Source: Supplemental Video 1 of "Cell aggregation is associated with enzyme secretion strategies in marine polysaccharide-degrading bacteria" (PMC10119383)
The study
The authors compare marine Vibrio strains that differ in how much alginate lyase (the enzyme that breaks down the algal polysaccharide alginate) they secrete. They use batch cultures, microfluidics with single-cell tracking, and a mathematical model.

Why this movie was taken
It is one of six movies, one per strain, of cells in microfluidic chambers. This one shows V. splendidus 13B01, already known as a high secretor, in a representative chamber fed 0.1% alginate as sole carbon source at 25 °C. Chambers are 60–120 × 60 × 0.56 µm, so cells grow as a monolayer; they can adhere to the glass or leave, and medium diffuses in from a flow channel. Phase-contrast images (100× objective) were taken every 8 min. The frames appear to be the computer-segmented, tracked version: black background, false colours, no fluorescent marker. In the matching figure, one colour means descent from the same founder cell; this is presumably also true here. Single panel; printed clock 00:00 to 23:52 h; scale bar 10 µm.

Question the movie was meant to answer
How do cells of this strain grow on alginate, and how are they and their descendants arranged in the chamber over time?

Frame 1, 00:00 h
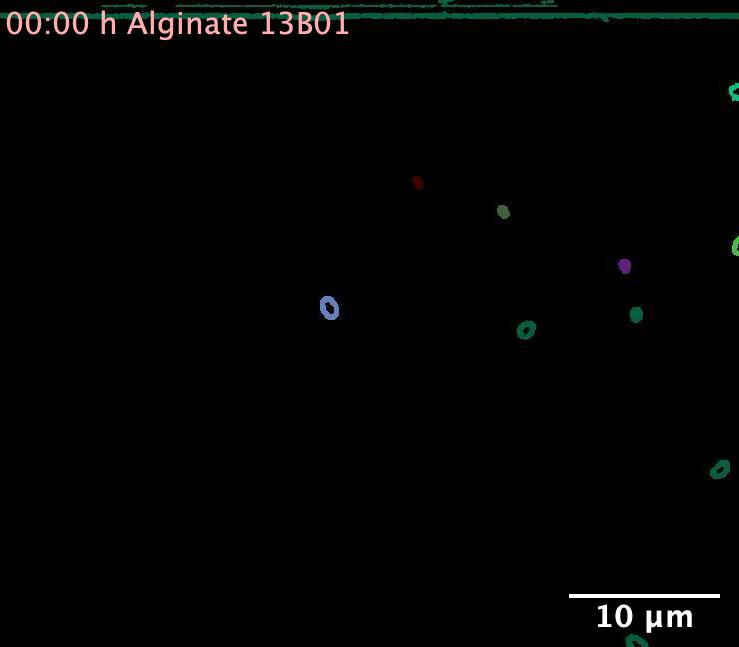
Founder cells of *V. splendidus* 13B01 sit sparsely in a chamber where alginate is the only carbon source. The polymer is too large to import, so cells of this kind secrete alginate lyases, which cut it by β-elimination into oligosaccharides. From work on another vibrio, these pass through an outer-membrane porin and inner-membrane transporters, are trimmed to monomers and enter central metabolism (PMC13390454). Because cutting happens outside the cell, enzyme and products can diffuse to neighbours or be lost toward the flow channel. In batch culture this strong secretor showed no density dependence, unlike the weaker 12B01 (PMC6792450), so scattered cells might grow alone; they could still gain from staying close to kin. Since cells can adhere, swim or leave, the movie tests both growth and whether descendants stay together.

At time zero the population is at very low density: about ten objects, most several micrometres from their nearest neighbour, with no clusters and much of the chamber empty. The cells are short ovals of about 1.5–1.7 µm, among rounder objects of about 1 µm or less, and none shows a clear division constriction, which fits cells that are not yet growing fast, though one frame cannot show this. Hollow outlines are segmentation rims. Several separate cells share one colour with the chamber wall, so that label probably does not indicate kinship.

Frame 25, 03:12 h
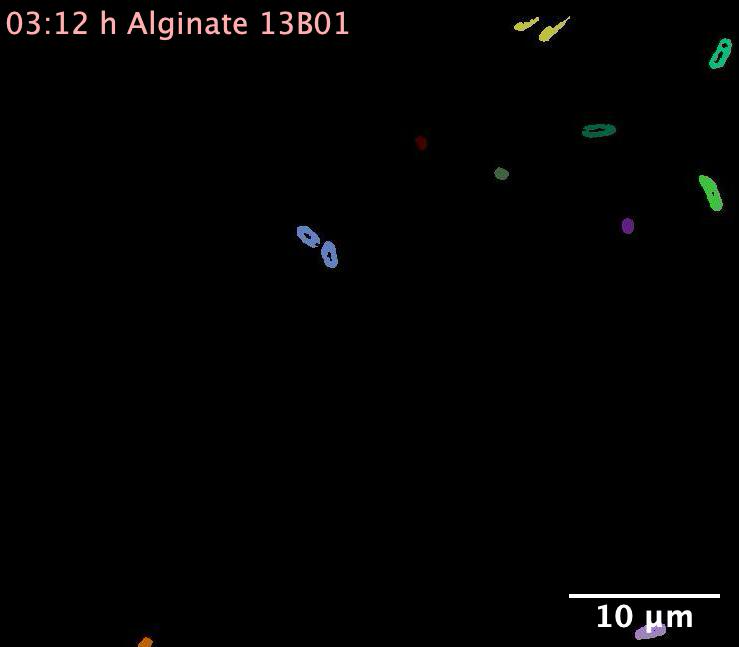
Some founders are converting alginate into biomass, and at least one has completed a division with no settled neighbour nearby; only two transient visitors lie within a few micrometres around 01:20–01:36. The isolated cell lengthens steadily from about 1.7 to 2.8 µm by 02:08, is pinched in the middle at about 3.1 µm by 02:40, and by 02:48 is two daughters, still almost pole to pole at 03:12 and both carrying its label, which supports kinship colouring for tracked cells. Elongation is already visible by 00:32, so any lag was short, although this first cycle is slow, about 3 h per doubling of length. This cell probably frees and captures enough oligosaccharide with its own lyases, although enzyme or products from the visitors or from cells outside the view, or stored carbon, could contribute.

Growth is uneven: a founder nearer the flank lengthens to about 2.6 µm without dividing, while three small round objects stay at about 1 µm or less, perhaps dormant or dead cells. Several others vanish, and cells turn up in empty spots, sharing the label of untracked objects; this suggests detachment and swimming. The shift common to all the settled cells is stage drift.

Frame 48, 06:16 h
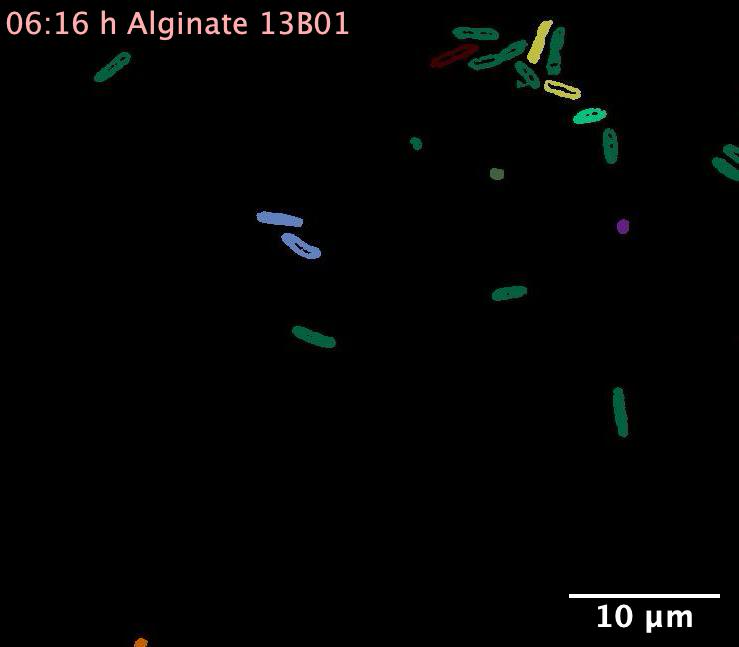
The population is now growing faster, but many new cells do not stay where they were born. The two sisters of the isolated founder swing from end-to-end to side-by-side and reach about 3.5 µm by 04:56, when both are constricted. By 05:04 one has split into two 2 µm daughters that stay, while the other, still a pinched pair, is gone by 05:12; kin born beside each other minutes apart thus differ in whether they remain. The two that stay are back near 3 µm by 06:16. Division about 2.2 h after the last one, and length doubling in a little under 2 h, suggest that alginate products are supporting steady growth. Another cell divides near 04:16; its daughters lie apart by 04:24 and are gone by 04:48, which suggests swimming or weak adhesion.

Meanwhile about nine rods form a loose group at one end of the view, through local division and probably immigration, while lone rods settle elsewhere. The three round objects still do not grow, fitting dormancy or death. One label passes from a round object to a rod, so even tracked colours are not reliable evidence of kinship.

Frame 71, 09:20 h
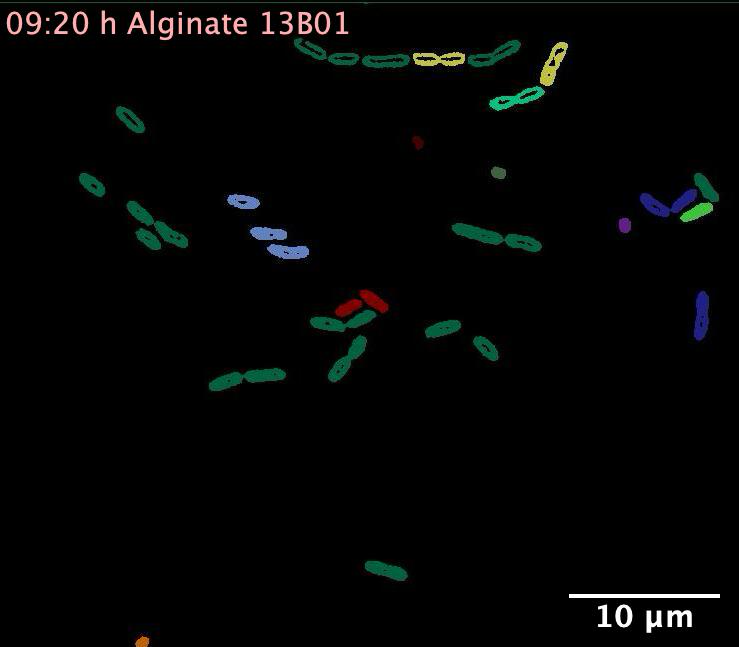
The population has roughly doubled, from about 17 to 32 rods, even though cells keep leaving, so alginate supports growth across a still sparse chamber. The once isolated lineage sets the pace: its two cells reach about 3.7 µm at 06:48, both divide between 07:04 and 07:12, and by 07:20 one daughter of each has left. The remaining two lengthen again, and one leaves two adjoining daughters by 08:48. The other, constricted at almost 4 µm by 09:12, is a single 2 µm cell at 09:20, having probably divided and lost a daughter. A cycle of about 1.75–2.2 h, close to the previous one, suggests oligosaccharide supply is not yet falling behind.

The loose group thins into an end-to-end chain about 15 µm long, with constrictions in several members. Repeated division along one axis with weak separation could produce this, though settling beside kin is possible. Elsewhere rods appear in pairs and small sets, then relocate or vanish, consistent with swimming and brief attachment. The round objects remain inert.

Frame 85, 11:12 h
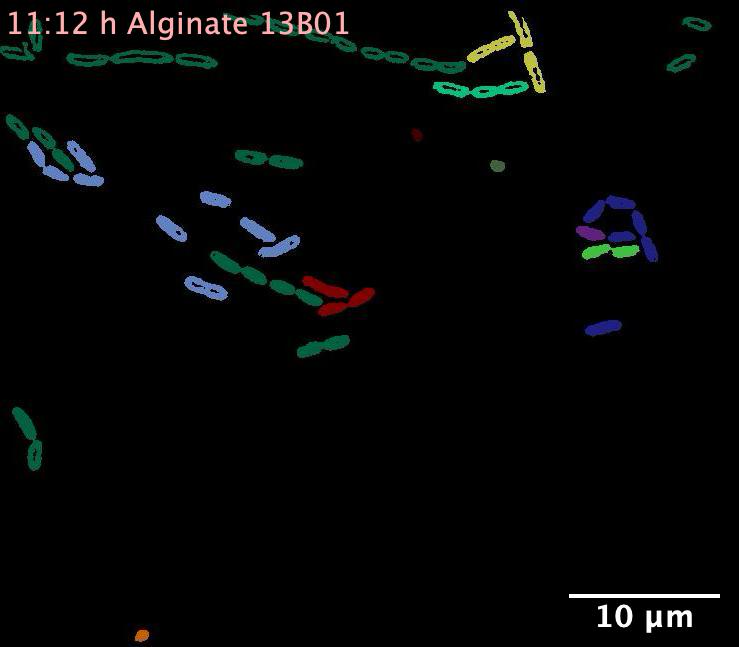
The population is shifting from growing and scattering toward growing and keeping its daughters, rising from about 32 to 55 rods. Near the flank, four rods, already 2.5–2.9 µm long at 10:00, lengthen to about 3.0–3.5 µm and constrict by 10:32, and about eight remain by 11:12, curled into a compact microcolony. Their near-synchronous division fits recent common descent. It makes numbers double in about an hour, while elongation itself takes nearer 2 h per doubling, as before. In the central cluster, an end-to-end pair becomes a chain of four by 10:56, supporting division with weak separation as a source of the chains. Alginate products thus still support fast growth in these groups, although a lone rod below the flank lengthens more slowly, from 1.8 to 2.4 µm in 72 minutes. Daughters probably stay through adhesion or incomplete separation; clustering could also let them share oligosaccharides, though growth alone cannot show that.

Dispersal and regrouping continue: several rods and pairs seen at 09:20 vanish by 10:00, and others settle elsewhere. By 10:56 a chain on the centre's outer side has broken, two rods staying near the central cluster and others regrouping farther out. One round object's label jumps to a rod by 10:00, too fast for growth, and another label spreads between separate groups, so kinship there remains uncertain.

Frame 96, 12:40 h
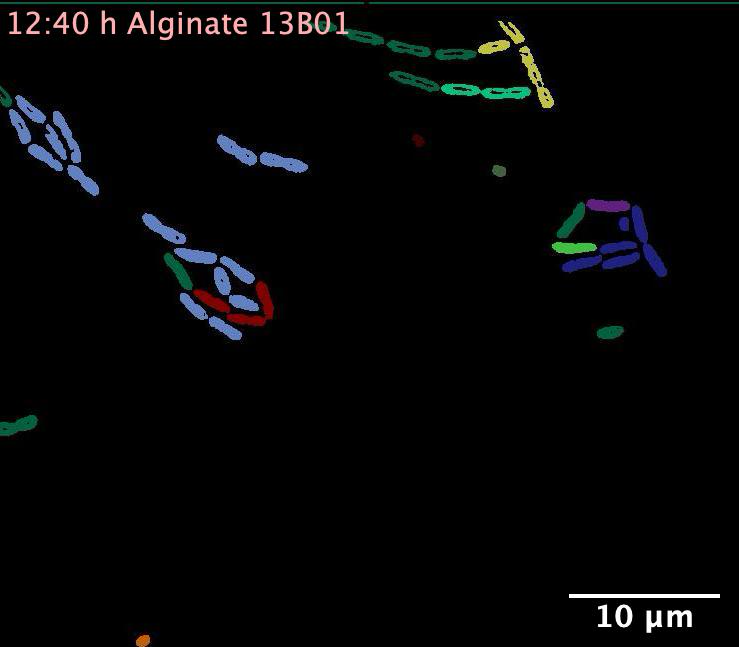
Growth continues, but dispersal now outweighs it: visible rods fall from roughly 55 to 45. Near the flank, the same eight rods keep their arrangement and lengthen from roughly 1.8–2.0 to 2.4–3.0 µm without separating, so alginate products still support biomass gain. Their combined size doubles in about 2.7 h, however, so elongation is beginning to lag behind the earlier rate of roughly 2 h; the lone rod below them grows about as slowly, so crowding cannot be the only reason. Their labels switch between cells, further weakening colour as evidence of kinship.

In the centre, loose chains and pairs rearrange between 11:28 and 11:44 into a compact group of about ten rods that then holds together. Growth cannot do this so quickly; motility or flow probably moved weakly attached cells, with cell-cell adhesion keeping them together. Meanwhile the chain of long rods near the chamber edge vanishes. The lone rod reaches about 3 µm, constricts by 12:00 and is two cells at 12:16, but only one short cell remains by 12:32, so one daughter has left.

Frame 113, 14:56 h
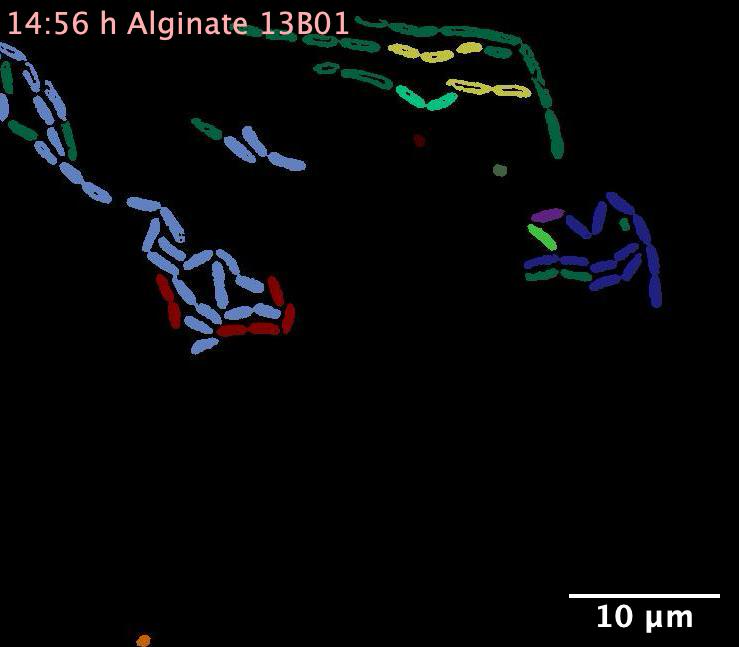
The population has switched back to growing in place: nearly every settled rod divides about once and the daughters stay. The central cluster goes from 11 to about 21 rods and the cluster across the chamber from 8 to about 16. Biomass lags behind numbers: the area the cells cover in each cluster grows only about 1.4–1.5-fold in 2.3 h, roughly 4 h per doubling, so long rods have mostly been cut into shorter ones. Growth has therefore slowed to about half its early rate just as daughters begin to stay; alginate products may be getting scarcer, though the movie does not report them. The flank rods, long at 12:40, divide between about 13:04 and 13:52. Total rods rise from about 45 to 75, although some along the chamber edge may only now be segmented.

Sisters mostly remain joined pole to pole. As they lengthen, several pairs kink into V shapes or zigzags, and one family of four slides partly side by side. This looks like buckling, with growth pushing against neighbours or glass adhesion while cohesive poles act as hinges, leaving open loops rather than dense packing. Two lone rods vanish by 13:20, so isolated cells may hold on less firmly than clustered ones, though two is few.

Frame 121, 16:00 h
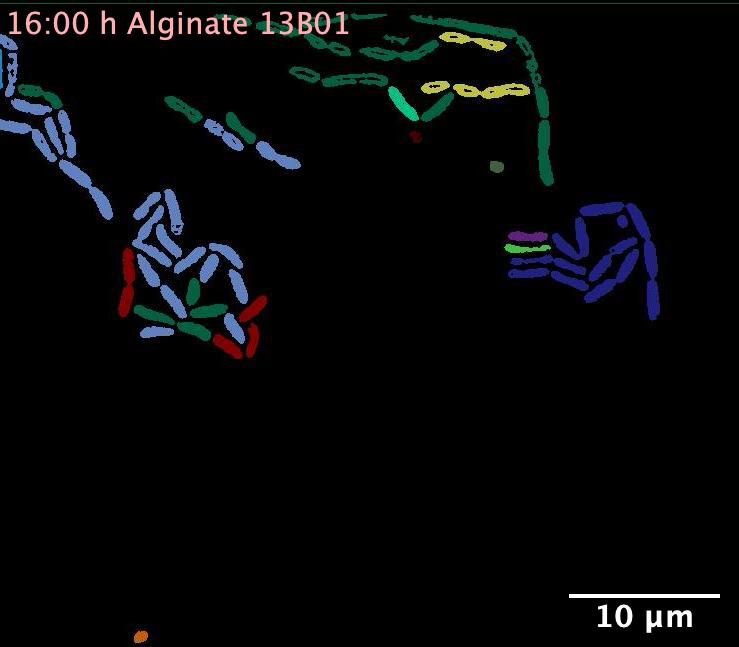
The clusters are in the elongation phase of their next cell cycle and shed almost no cells. Flank rods lengthen from about 2.1 to 2.5 µm and stay near 16. The central cluster goes from 21 to about 22, as its longest inner rod (about 3 µm) pinches at 15:28 and is two cells by 15:52. With most rods having last divided before 14:56, a shared cycle stage explains the lack of division. Elongation is nevertheless slow: the flank rods' gain, and the steady lengthening of a chain on the central cluster's outer side from 3.8 to 4.6 µm, both imply about 4 h per doubling, so limited alginate products remain possible. In the loose set nearby, one rod appears to divide by 15:52 and others are constricted.

With little division, elongation appears to drive rearrangement. A central end-to-end pair folds from an open angle into a narrow V, and a chain near the chamber edge kinks. Flank rods swing parallel within about 8 minutes, perhaps a sudden release of built-up stress, though flow or motility could contribute. The lower central cluster slides about 1.5 µm beyond stage drift without breaking up, so cell-cell cohesion probably exceeds grip on the glass. The round objects remain inert.

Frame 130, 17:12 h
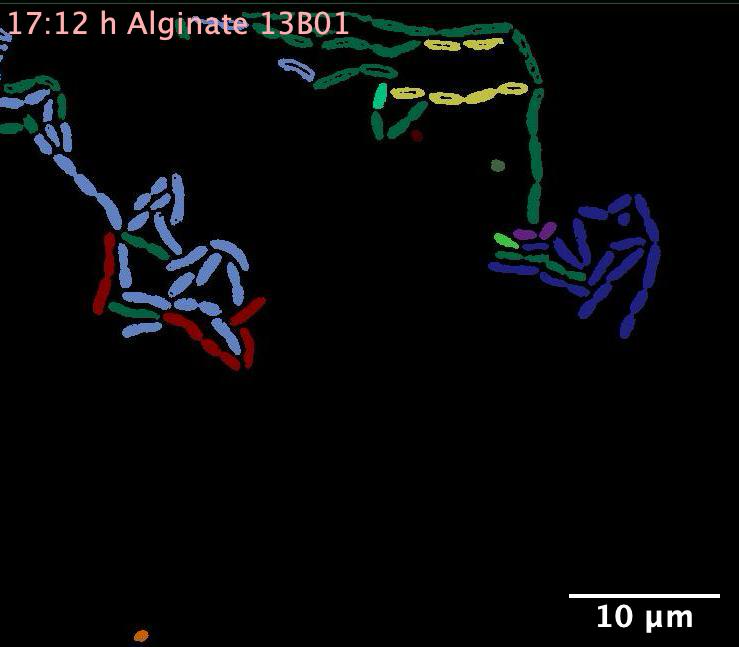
The clusters have gone from elongating into a new, staggered round of division, again keeping their daughters. In the flank cluster one stacked rod separates by 16:48 and its neighbour by 17:04; the total rises from 16 to about 22. The central cluster goes from about 22 to 26, including a narrow V pair that becomes four short cells by 17:04. This supports the earlier elongation reading and suggests that alginate products still sustain growth.

Growth is also joining groups. Two end-to-end chains lengthen steadily: one divides and reaches the central cluster, while the other advances about 2.5 µm until it nearly touches the flank cluster. The central ring widens, probably because growing, pole-linked rods push one another outward.

The loose set behaves differently, shifting several micrometres by 16:16 and leaving its site by 16:24, too fast for growth. It keeps its string-like order at first, so flow or detachment as a unit fits better than independent swimming. Some may have joined the edge chains, but the clock obscures that area.

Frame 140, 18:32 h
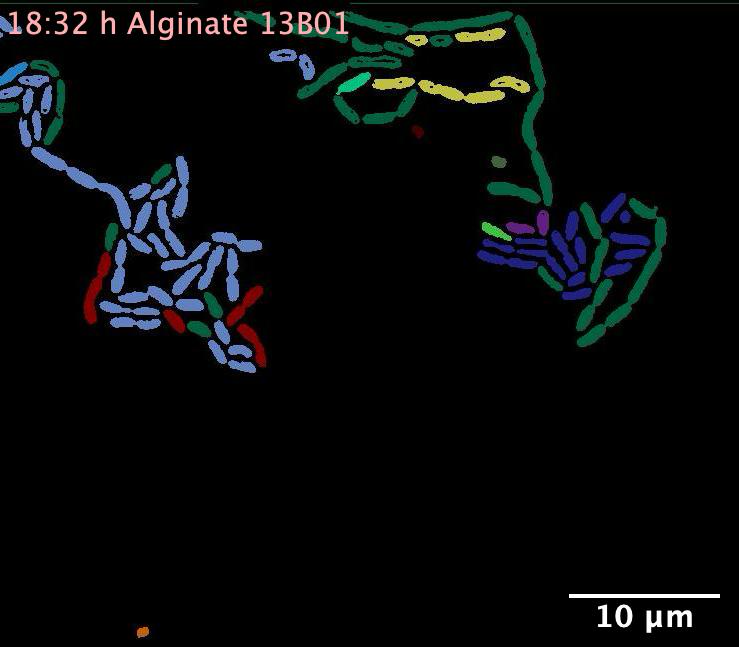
The clusters are still growing by retaining daughters, with no clear departure from either one. The central cluster goes from about 26 to 40 rods and the flank cluster from 22 to about 31. This burst is a round of division more than faster growth: over the same 80 minutes the chain along the centre's outer side lengthens only about a quarter, from 5.5 to 6.8 µm, or roughly 4 h per doubling, so alginate products sustain a steady but moderate pace. Divisions are staggered: one rod bordering the central void splits by 17:28, stacked pairs below it mostly by 18:16.

Growth against neighbours is bending the chains. The three-rod bridge to the upper group lengthens by about 2 µm without dividing and bows. The edge chain folds at its tip by 17:28, its last rod swinging aside rather than pushing into the flank cluster, which supports poles acting as hinges. Near the edge, a V opens into a loop as one rod divides.

The flank cluster packs more tightly as its outer arm swings about 2.5 µm inward, probably through elongation and cohesion, while the centre keeps its void. Widespread relabelling in the flank cluster reflects tracking, not new ancestry.

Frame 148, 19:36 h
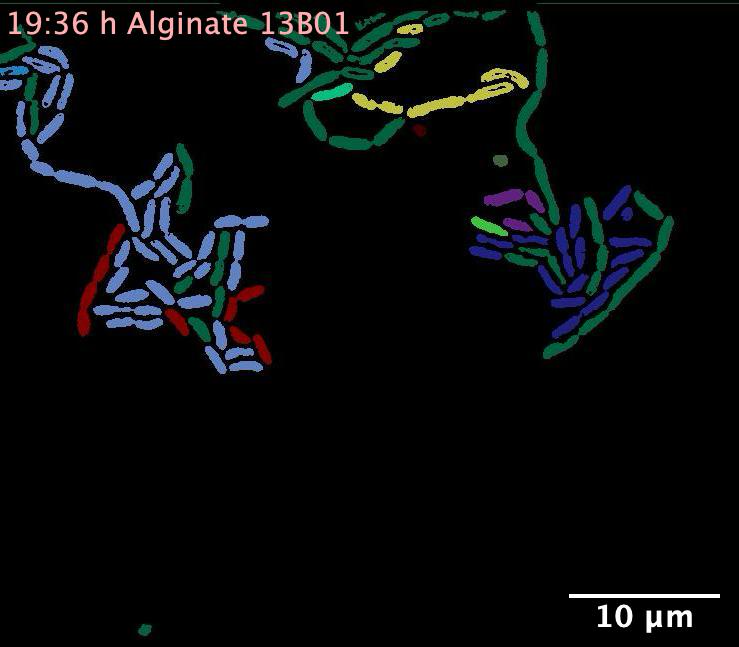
The rods are mostly elongating, with few divisions, and growth is turning crooked chains into closer-packed rows. Counts rise only modestly, from about 40 to 44 in the central cluster and 31 to 35 at the flank. Growth is now clearly uneven. Rods in the edge loop lengthen from roughly 2.1 to 2.8 µm without dividing, a pace of about 2.5 h per doubling, so there the lack of division is a cycle phase. The chain along the central cluster's outer side gains only about 15% in the same 64 minutes and has slowed from about 4 to 6 h per doubling, although it borders open medium; a local shortage of alginate products around the cluster is one possible reason. Neither cluster visibly sheds cells.

Beside the central void, a long inner rod separates into two by 19:04. Its daughters and the rod below, previously tilted, line up as a column, while an adjoining end-to-end pair folds at its joint. The flank's outer arm closes against an inner pair and its tip advances about 2 µm, probably through elongation plus lateral cohesion.

Poles still behave as hinges: the bridge lengthens and bends sharply near the upper group, and the edge loop bulges outward. The edge chain now reaches the flank cluster, so separate groups are merging by growth.

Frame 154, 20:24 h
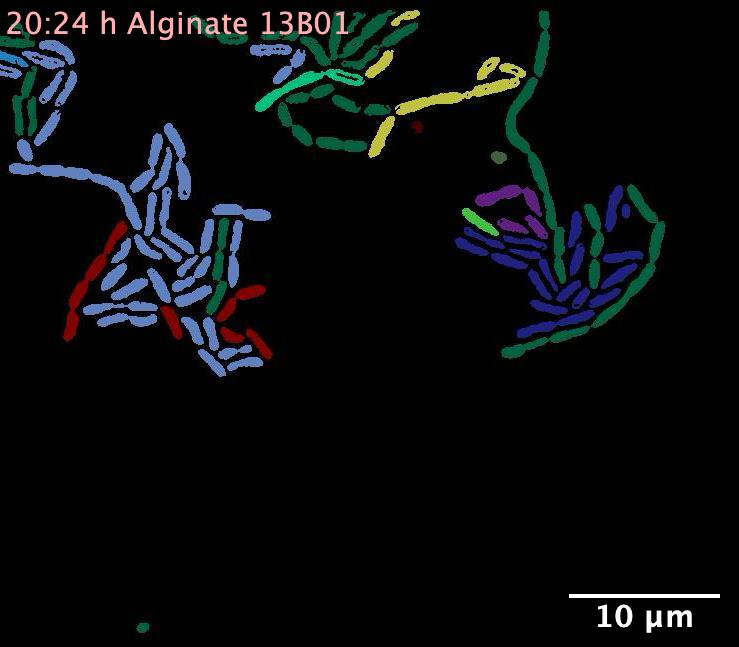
The rods are still growing and keeping their daughters, but in much of the population elongation stays slow. The bridge, the flank's outer arm and the chain on the central cluster's outer side lengthen only about 12–17% in 48 minutes, or roughly 3.5–6 h per doubling. For the central chain that is no slower than in the previous interval, so the reduced pace is holding rather than setting in now. Numbers barely rise (about 44 to 46 in the centre, 35 to 37 at the flank). Growth is not equally slow everywhere: rods of the edge loop keep lengthening at about 2.5 h per doubling to 3 µm or more. Local differences in alginate products are one possibility, differences between cells another.

Near the chamber edge, at least one long rod of the loop divides by 20:24, while its neighbours are still long, so division there is less synchronous than elongation. The loop bulges further, probably because its chains lengthen between linked ends.

The outer arm's tip advances nearly 3 µm beyond drift as the arm curls beneath the flank cluster, carrying an inner pair with it; cohesion probably makes it bend rather than detach. The bridge's end swings past the upper group's tip, so that polar contact seems to pivot or slip.

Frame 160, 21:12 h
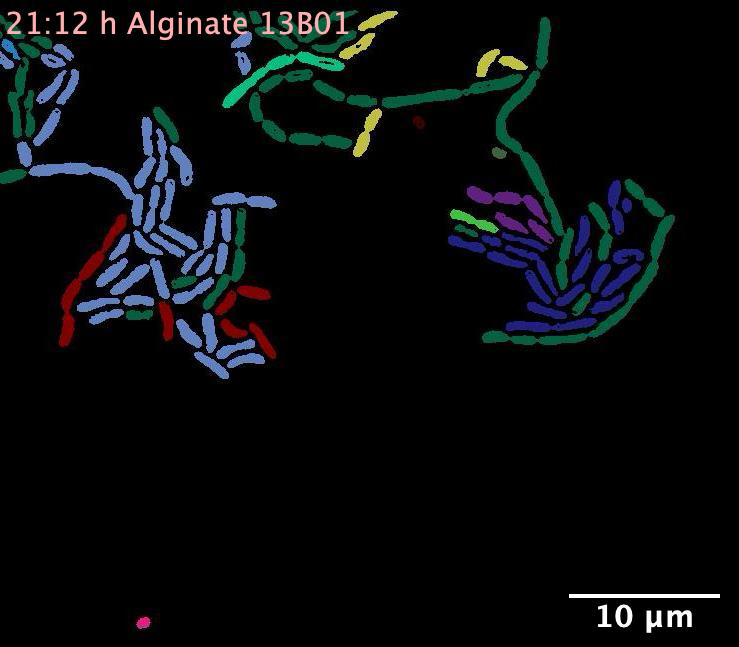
Growth remains slow, with no visible shedding. The chain along the central cluster's outer side and the chain tying the edge loop to the edge chain both lengthen only about 10–12% in 48 minutes, or 5–6 h per doubling, so the central chain keeps the pace it has had since about 19:00. The slowdown now reaches the edge loop too: its end rod, which had been doubling in about 2.5 h, gains only about 13%. Both chains and this rod border open medium, so packing alone is unlikely to explain it; chamber-wide depletion of alginate products is one possibility, a change in cell physiology another. Numbers rise by only a few cells per cluster, including a division at the start of the flank's outer arm.

Slow growth still moves whole groups. The tie chain holds at the edge chain while its other end advances about 0.9 µm, and the loop's far side moves nearly 2 µm, so loop growth probably adds the rest. The outer arm's tip creeps another 1.5 µm beneath the flank cluster. Pole contacts have limits: atop the central cluster, two rods that met at an apex slide apart, yet both stay attached to neighbours.

